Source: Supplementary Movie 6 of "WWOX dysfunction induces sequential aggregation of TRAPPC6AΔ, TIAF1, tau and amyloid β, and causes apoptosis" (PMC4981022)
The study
The authors express fluorescently tagged TRAPPC6AΔ (TPC6AΔ), its point mutants and WWOX in cultured cells, and use time-lapse and FRET microscopy to follow where the proteins are, whether they bind and aggregate, and what happens to the cells under TGF-β.

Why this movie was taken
It tests the role of the Ser35 phosphorylation site. COS7 monkey kidney fibroblasts transiently express EYFP-TPC6AΔ(S35G), in which Ser35 is changed to Gly, together with ECFP-WWOX, and are exposed to TGF-β1 (5 ng/ml). It is one of a set that includes the non-mutated protein. One green channel is shown in a single panel; it is probably EYFP-TPC6AΔ(S35G), but the channel is not stated and could be the FRET signal. There is no clock in the frames and the frame interval is not given. Scale bar 0.02 mm (20 µm).

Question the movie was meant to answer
When Ser35 is altered, where is the protein over time under TGF-β1, does its distribution change, and what happens to the cell?

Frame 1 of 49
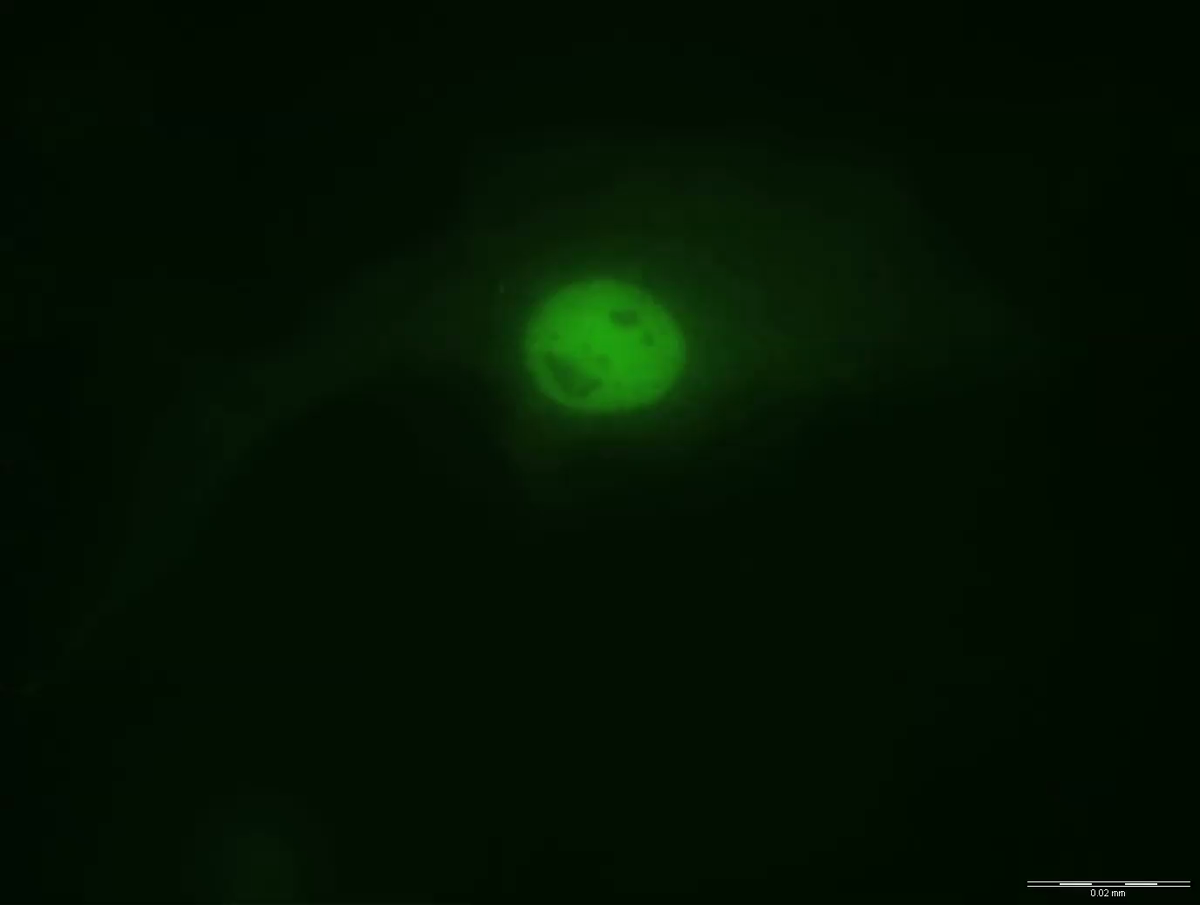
TRAPPC6A is a subunit of the TRAPP complexes, which tether transport vesicles on the ER–Golgi route, and TPC6AΔ is a shorter isoform prone to aggregate. WWOX is a tumour suppressor whose WW domains bind partner proteins; here it is co-expressed to test whether it holds TPC6AΔ in place or restrains its clumping. TGF-β1 acts through surface receptor kinases and could change both proteins' phosphorylation. Replacing Ser35 with Gly removes one phosphorylation site, so the experiment asks whether that site is needed for the protein to relocate or aggregate, and whether the cell survives.

At the start, the COS7 cell keeps its tagged protein, probably EYFP-TPC6AΔ(S35G), mainly in the nucleus. The nucleus is smooth and oval, about 20 µm long, and the thin, spread cytoplasm with its long process is only faintly labelled. The fusion, roughly 45 kDa, could slowly cross nuclear pores, but enrichment this strong suggests import or binding inside, perhaps to WWOX; a FRET signal would instead map where the two meet. The protein fills the nucleoplasm but is depleted from two larger patches and several small ones, the larger probably nucleoli. No bright aggregates are visible, and the cell looks spread and intact.

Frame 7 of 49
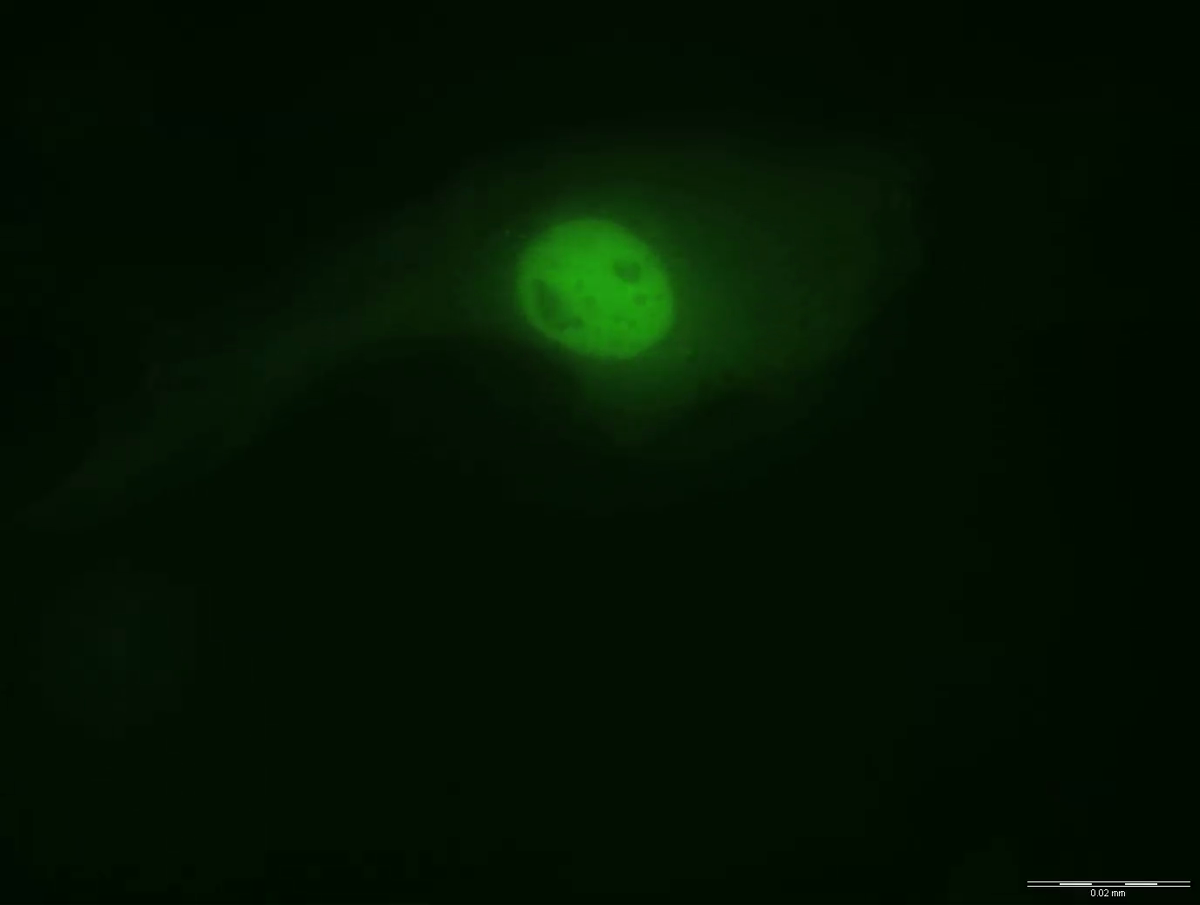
The cell remodels while its protein stays nuclear. The far margin of the cell body draws in, a short bulge of cytoplasm forms beside the nucleus, and the long process swings to a new angle, so adhesions are probably releasing and actomyosin is pulling. The nucleus shifts by several micrometres and gradually turns by about 25°, judged from its two nucleoli-like patches. Motors and actin that link the cytoskeleton to the nuclear envelope usually drive such turning. A faint neighbour moves much farther, so stage drift alone cannot explain all the motion.

The cytoplasm brightens modestly, most clearly around the nucleus and along the process, while the nucleus stays about as bright. Some protein may be leaving the nucleus or newly made, but in this widefield view a contracting, thicker cell body would also look brighter. No aggregates form, and the smooth nucleus shows no sign of death. Without a TGF-β1-free control, the movement cannot be credited to TGF-β1.

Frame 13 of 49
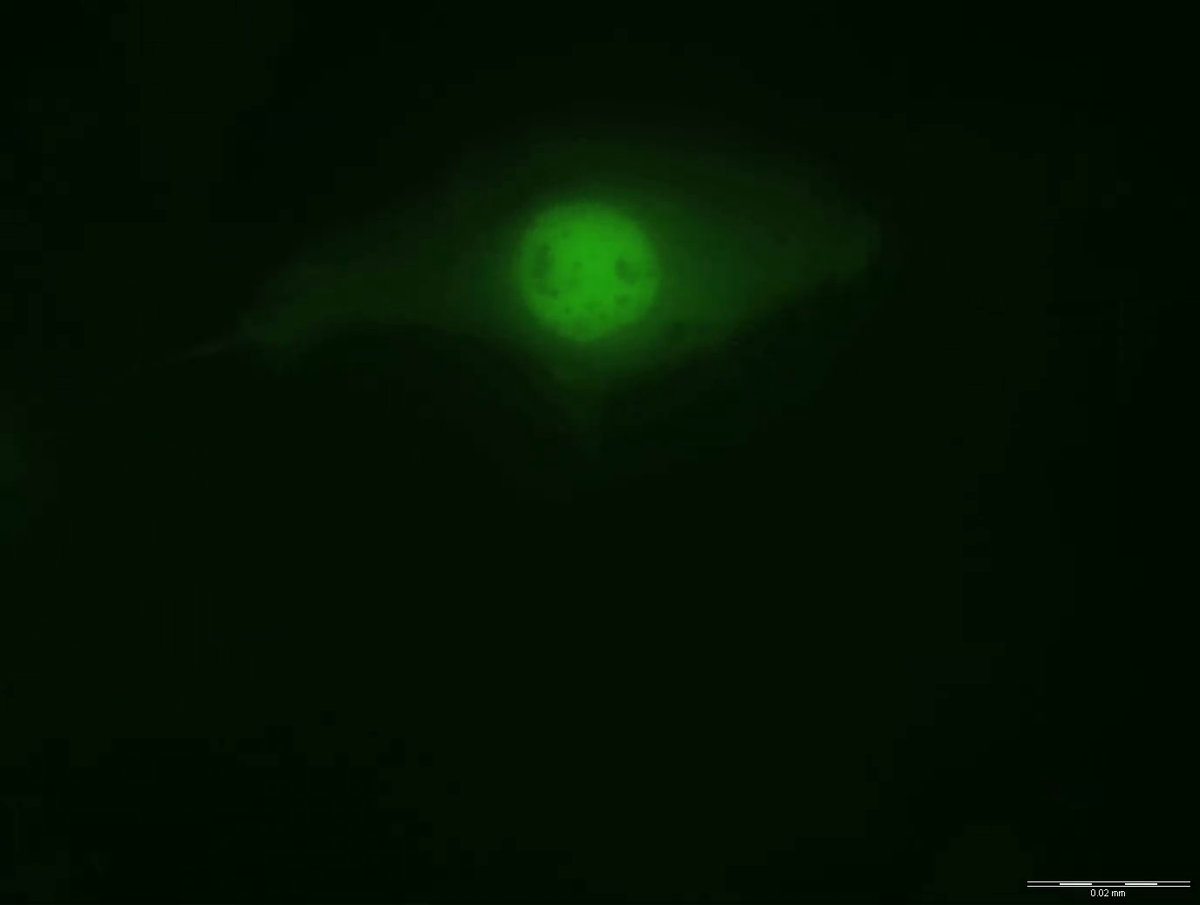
The cell pulls in its long process and becomes a shorter spindle, as expected when rear adhesions let go under actomyosin tension. The process first thins to a strand; its thicker cytoplasm then draws back more than 30 µm toward the nucleus in a few frames, leaving a fine tail that is probably a retraction fibre still stuck to the substrate. At the opposite end, the broad margin narrows to a point, and the bulge beside the nucleus spreads, then shrinks to a small spike. This could be ordinary migration, a TGF-β1 response or early loss of adhesion.

The nucleus turns about another 25° and changes from oval to nearly round, about 17 to 18 µm across, probably because a less spread cell stretches and flattens it less. TPC6AΔ(S35G), if that is the signal, stays in the nucleoplasm and out of the nucleoli-like patches, with no aggregates. Cytoplasm near the nucleus stays about as bright as before, and the total outside the nucleus falls as the cell shrinks, so nothing here points to export. The nucleus shows neither marked shrinkage nor fragmentation, so death is not evident.

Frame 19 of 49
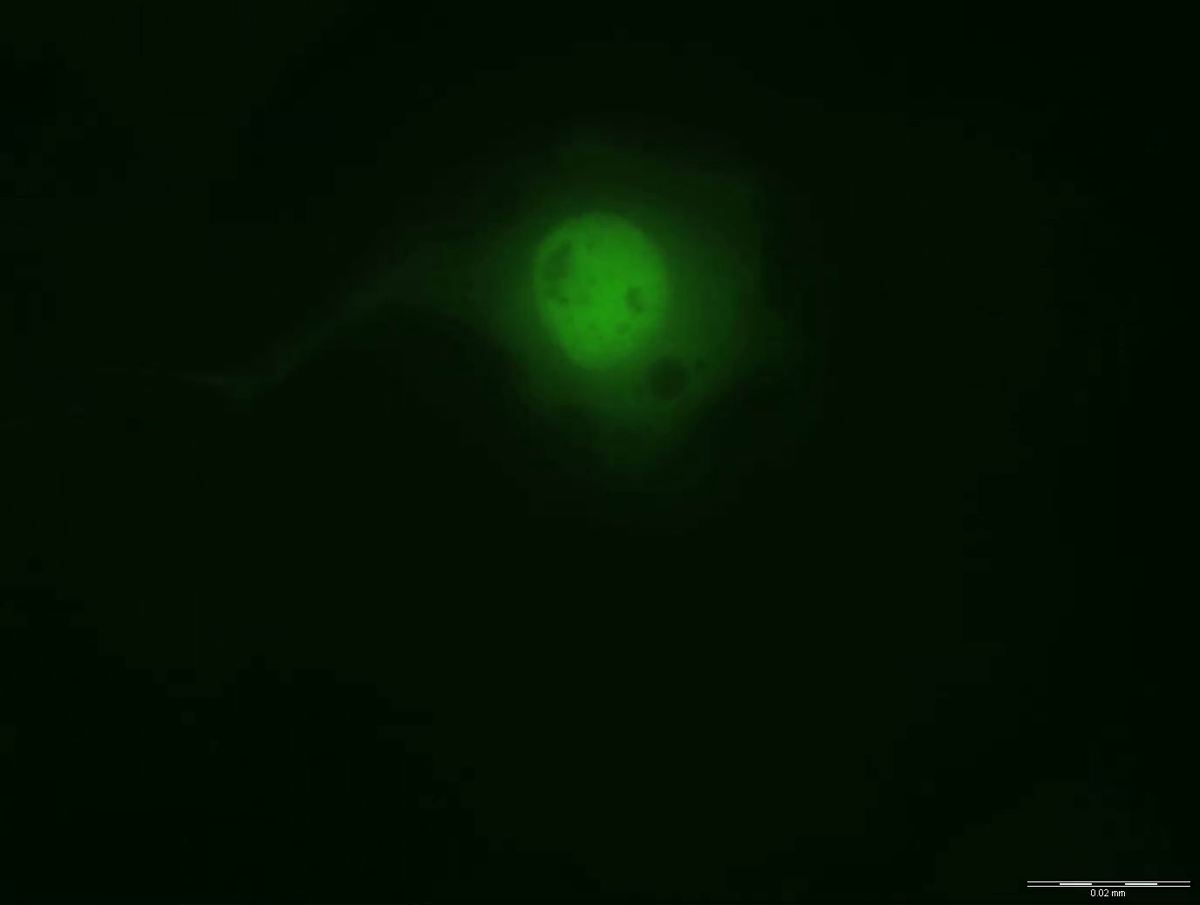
The cell now builds up a vacuole in the cytoplasm beside the nucleus while its body keeps contracting. The vacuole starts as a tiny unlabelled spot and grows steadily to about 5 µm, with smaller ones next to it, so it is probably a membrane-bound, fluid-filled compartment that excludes the tagged protein. It could be a macropinosome or a swelling endosome or lysosome, enlarged by fusion or water entry. That could reflect membrane-traffic stress, but one vacuole cannot be attributed to the mutant, WWOX or TGF-β1.

The cell's pointed end first spreads into a broad margin, then pulls in toward the nucleus. Opposite it, cytoplasm drains quickly from the process, leaving a thin, bent tail that still seems anchored. The nucleus turns roughly another 20° and becomes slightly egg-shaped, probably under uneven cytoskeletal tension. The tagged protein stays nuclear without aggregates; the brighter cytoplasm close around the nucleus fits a thicker cell body, though modest export remains possible.

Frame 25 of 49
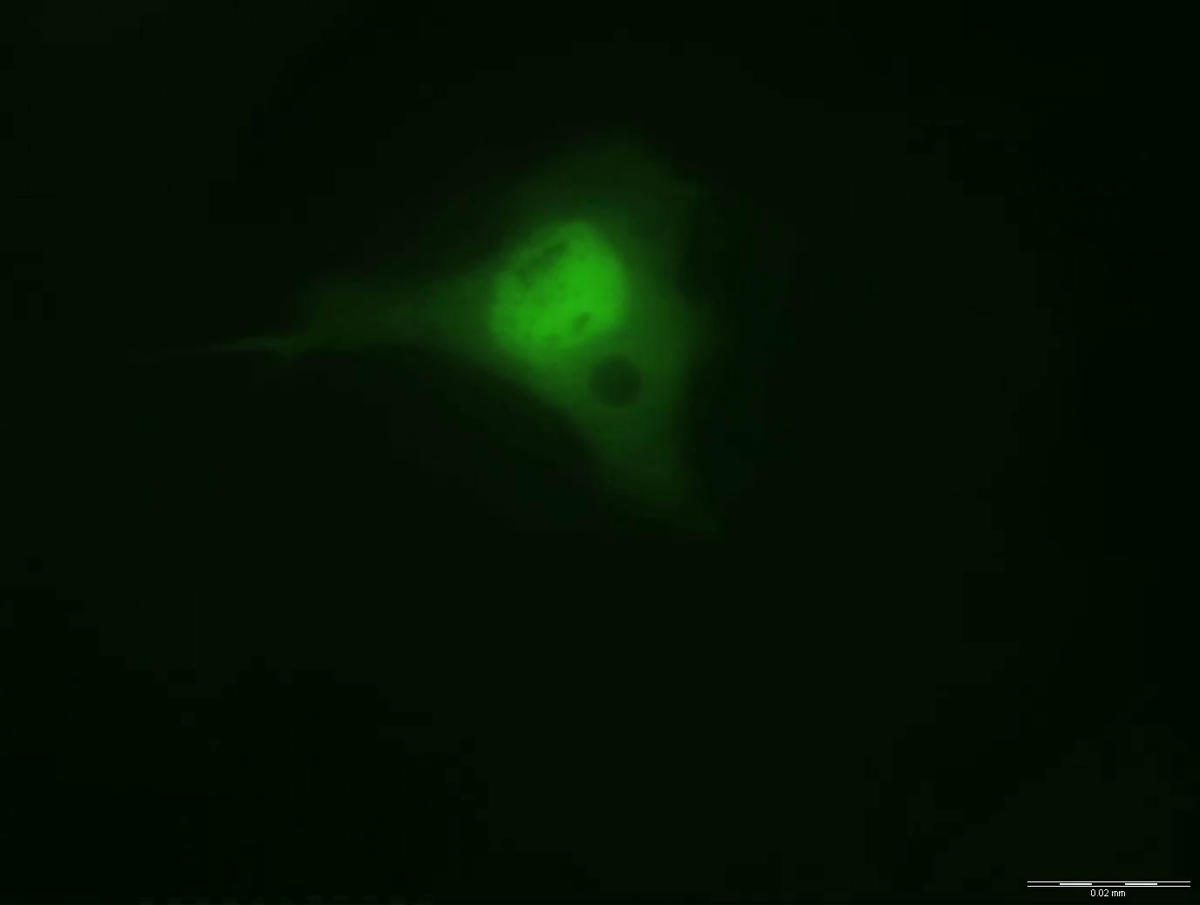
The cell now pulls itself taut between a few remaining anchor points. The broad margin opposite the process retracts by more than 10 µm, leaving inward-curved edges and a pointed corner, the shape expected when contractile actin cables span discrete adhesions. The bent process straightens as cytoplasm widens its base, so its fine tail is still attached and probably bears tension. The nucleus moves about 5 µm toward the process, turns roughly another 30° and becomes more angular, consistent with the cytoskeleton pulling on it.

The vacuole swells further, to about 6 µm, and rounds up. The small ones beside it are no longer distinct, so they may have fused with it, though no merger is resolved.

The tagged protein brightens in both nucleus and cytoplasm, the nucleus mostly toward the end. Compaction, thickening or focus could cause this, so it does not show net export. The protein stays mainly nuclear without aggregates, and the intact nucleus still argues against overt death.

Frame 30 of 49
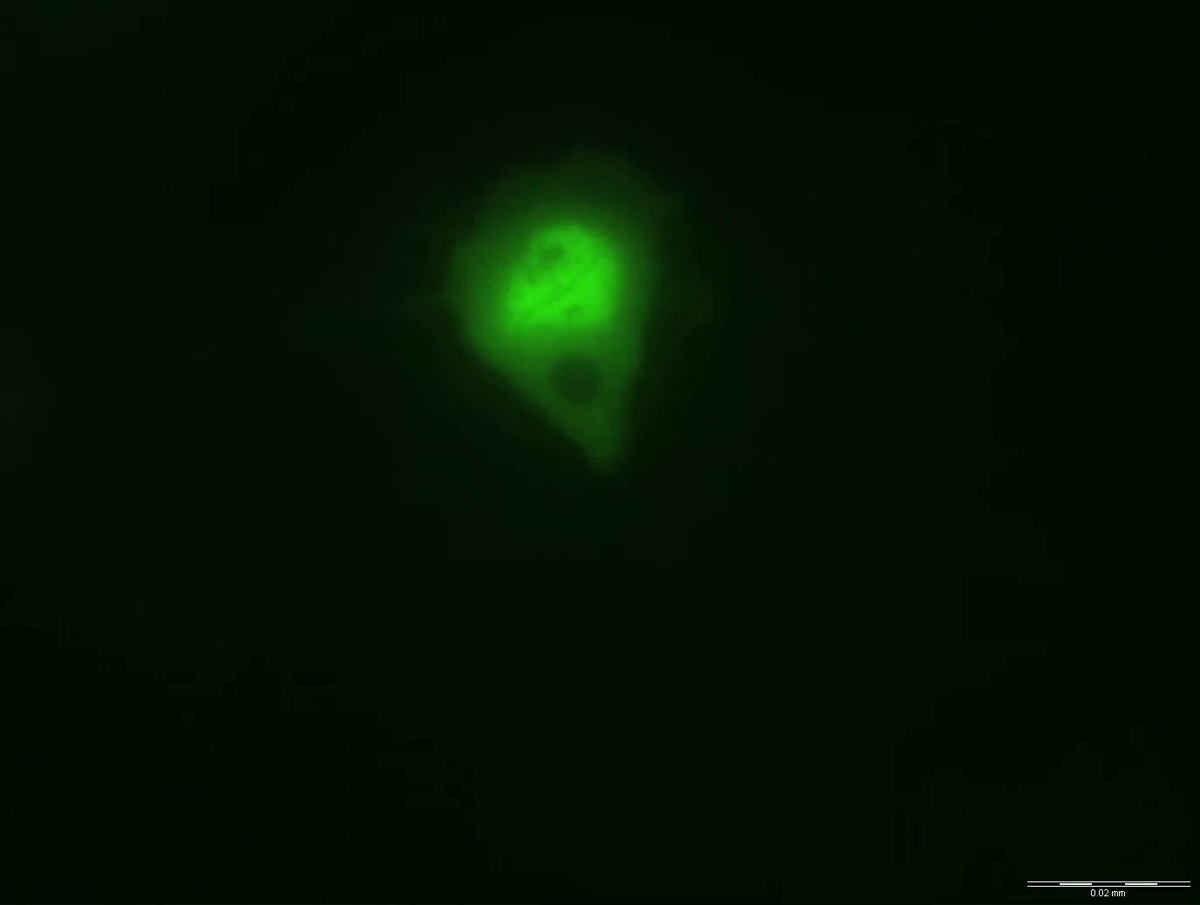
The cell loses its remaining outstretched anchorage and gathers into a compact teardrop, so contraction now outweighs adhesion. The pointed corner lets go first, snapping back more than 10 µm within one frame, as a tensed edge does when an adhesion fails. That margin stays briefly scalloped, then draws out again into a blunt tip that tapers. The long process drains more gradually, thins to a strand and is no longer detectable, leaving a rounded shoulder; its fine tail has either retracted or become too faint to see.

The nucleus barely turns but narrows from about 16 to 14 µm and flattens on its vacuole side. Reduced spreading could let it become taller, though early condensation is now possible; it has not fragmented. The vacuole stops growing, near 6 µm.

The tagged protein brightens clearly in nucleus and nearby cytoplasm together, fitting concentration into a smaller, thicker cell better than export. It remains mainly nuclear, without distinct aggregates.

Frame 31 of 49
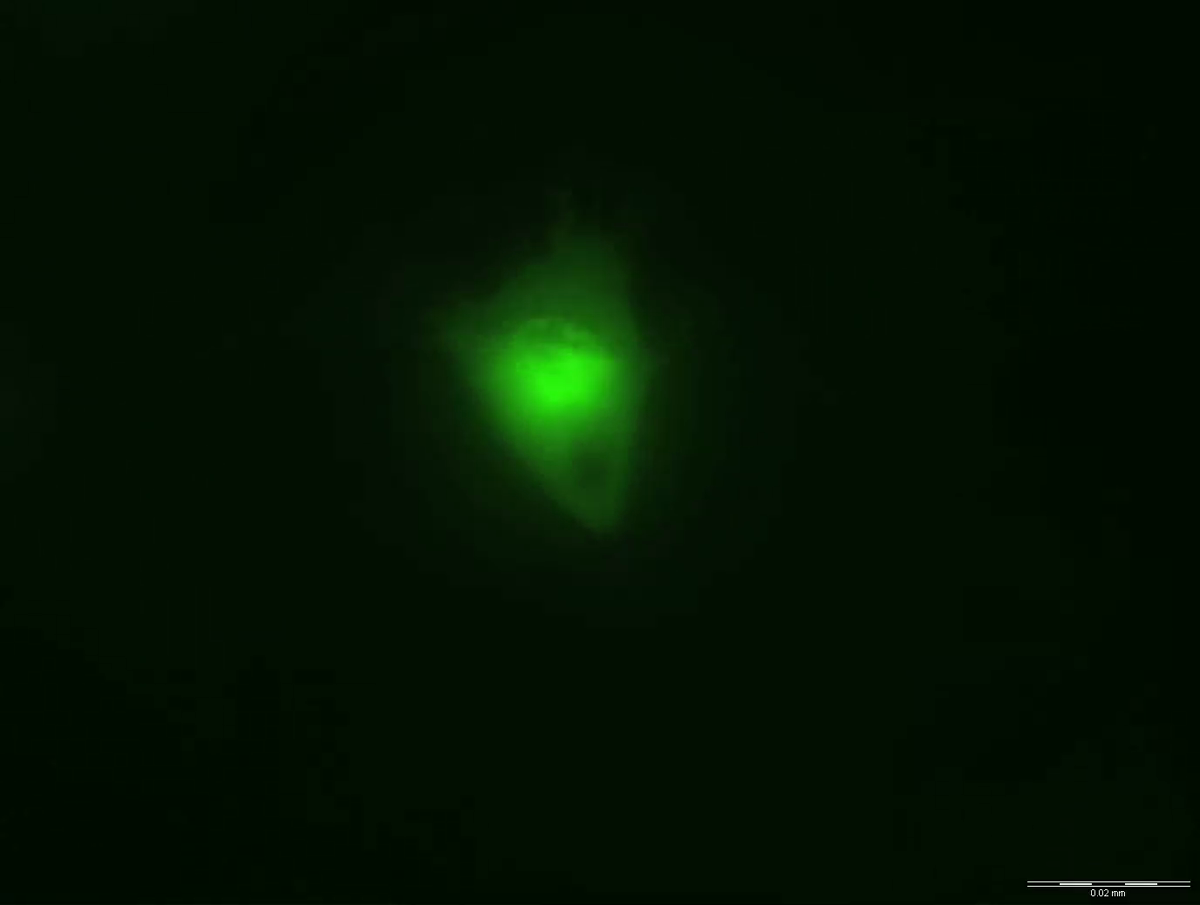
The cell abruptly contracts and shifts its contents toward the tapered tip, probably because adhesions at the opposite margin give way under tension. In one frame the nucleus and vacuole move about 11 µm but the tip only about 7 to 8 µm, so the cell deforms. A faint, out-of-focus neighbour at the edge of the field stays in place, which argues against a stage jump. The rounded far margin becomes angular, with a side point and a faint upper strand, probably cytoplasm still tethered by the remaining adhesions.

The tagged protein now peaks in the half of the nuclear region nearest the vacuole, leaving a dimmer, textured cap. The nucleus may be rounding or tilting out of focus, or condensing on one side. The straight boundary could be partly a compression artefact, and the fainter vacuole also suggests defocus. The bright, blurred region therefore cannot be called an aggregate, nor does it show export. Nucleoli-like patches are no longer distinct, but no fragments are visible, so death remains unproven.

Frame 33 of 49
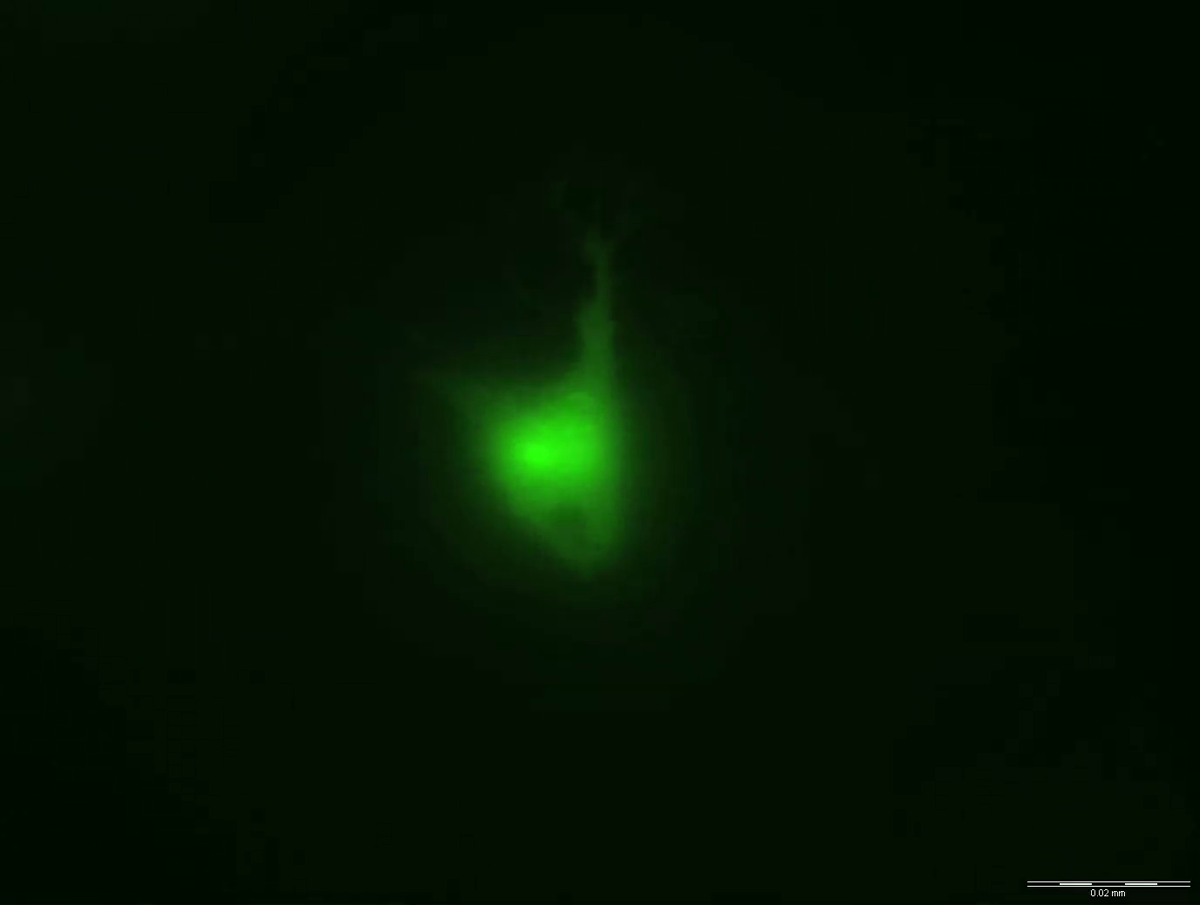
The cell is pulling its body away from its last far-side adhesions, and the cytoplasm left behind is drawn into a tether. The broad margin narrows on one side and becomes a strand roughly 20 µm long. Its frayed far end stays almost in place while the nuclear region moves about 9 µm toward the blunt tip, so this motion is mostly real retraction, not stage drift. The tip advances only about 6 µm and the vacuole draws closer to the nucleus, so the body is compacting, probably through actomyosin contraction as the cell rounds up.

The dim, textured cap first shrinks and shifts toward the strand's base, then leaves only a faint arc, and its straight boundary disappears. This supports rotation, changing focus or a compression artefact over stable one-sided condensation. The tagged protein still peaks in the nuclear region, lopsidedly, with a blurred edge and a brighter surrounding halo that fit a taller cell. Neither aggregates nor export can be resolved, and nuclear fragments are not visible; rounding alone does not prove death.

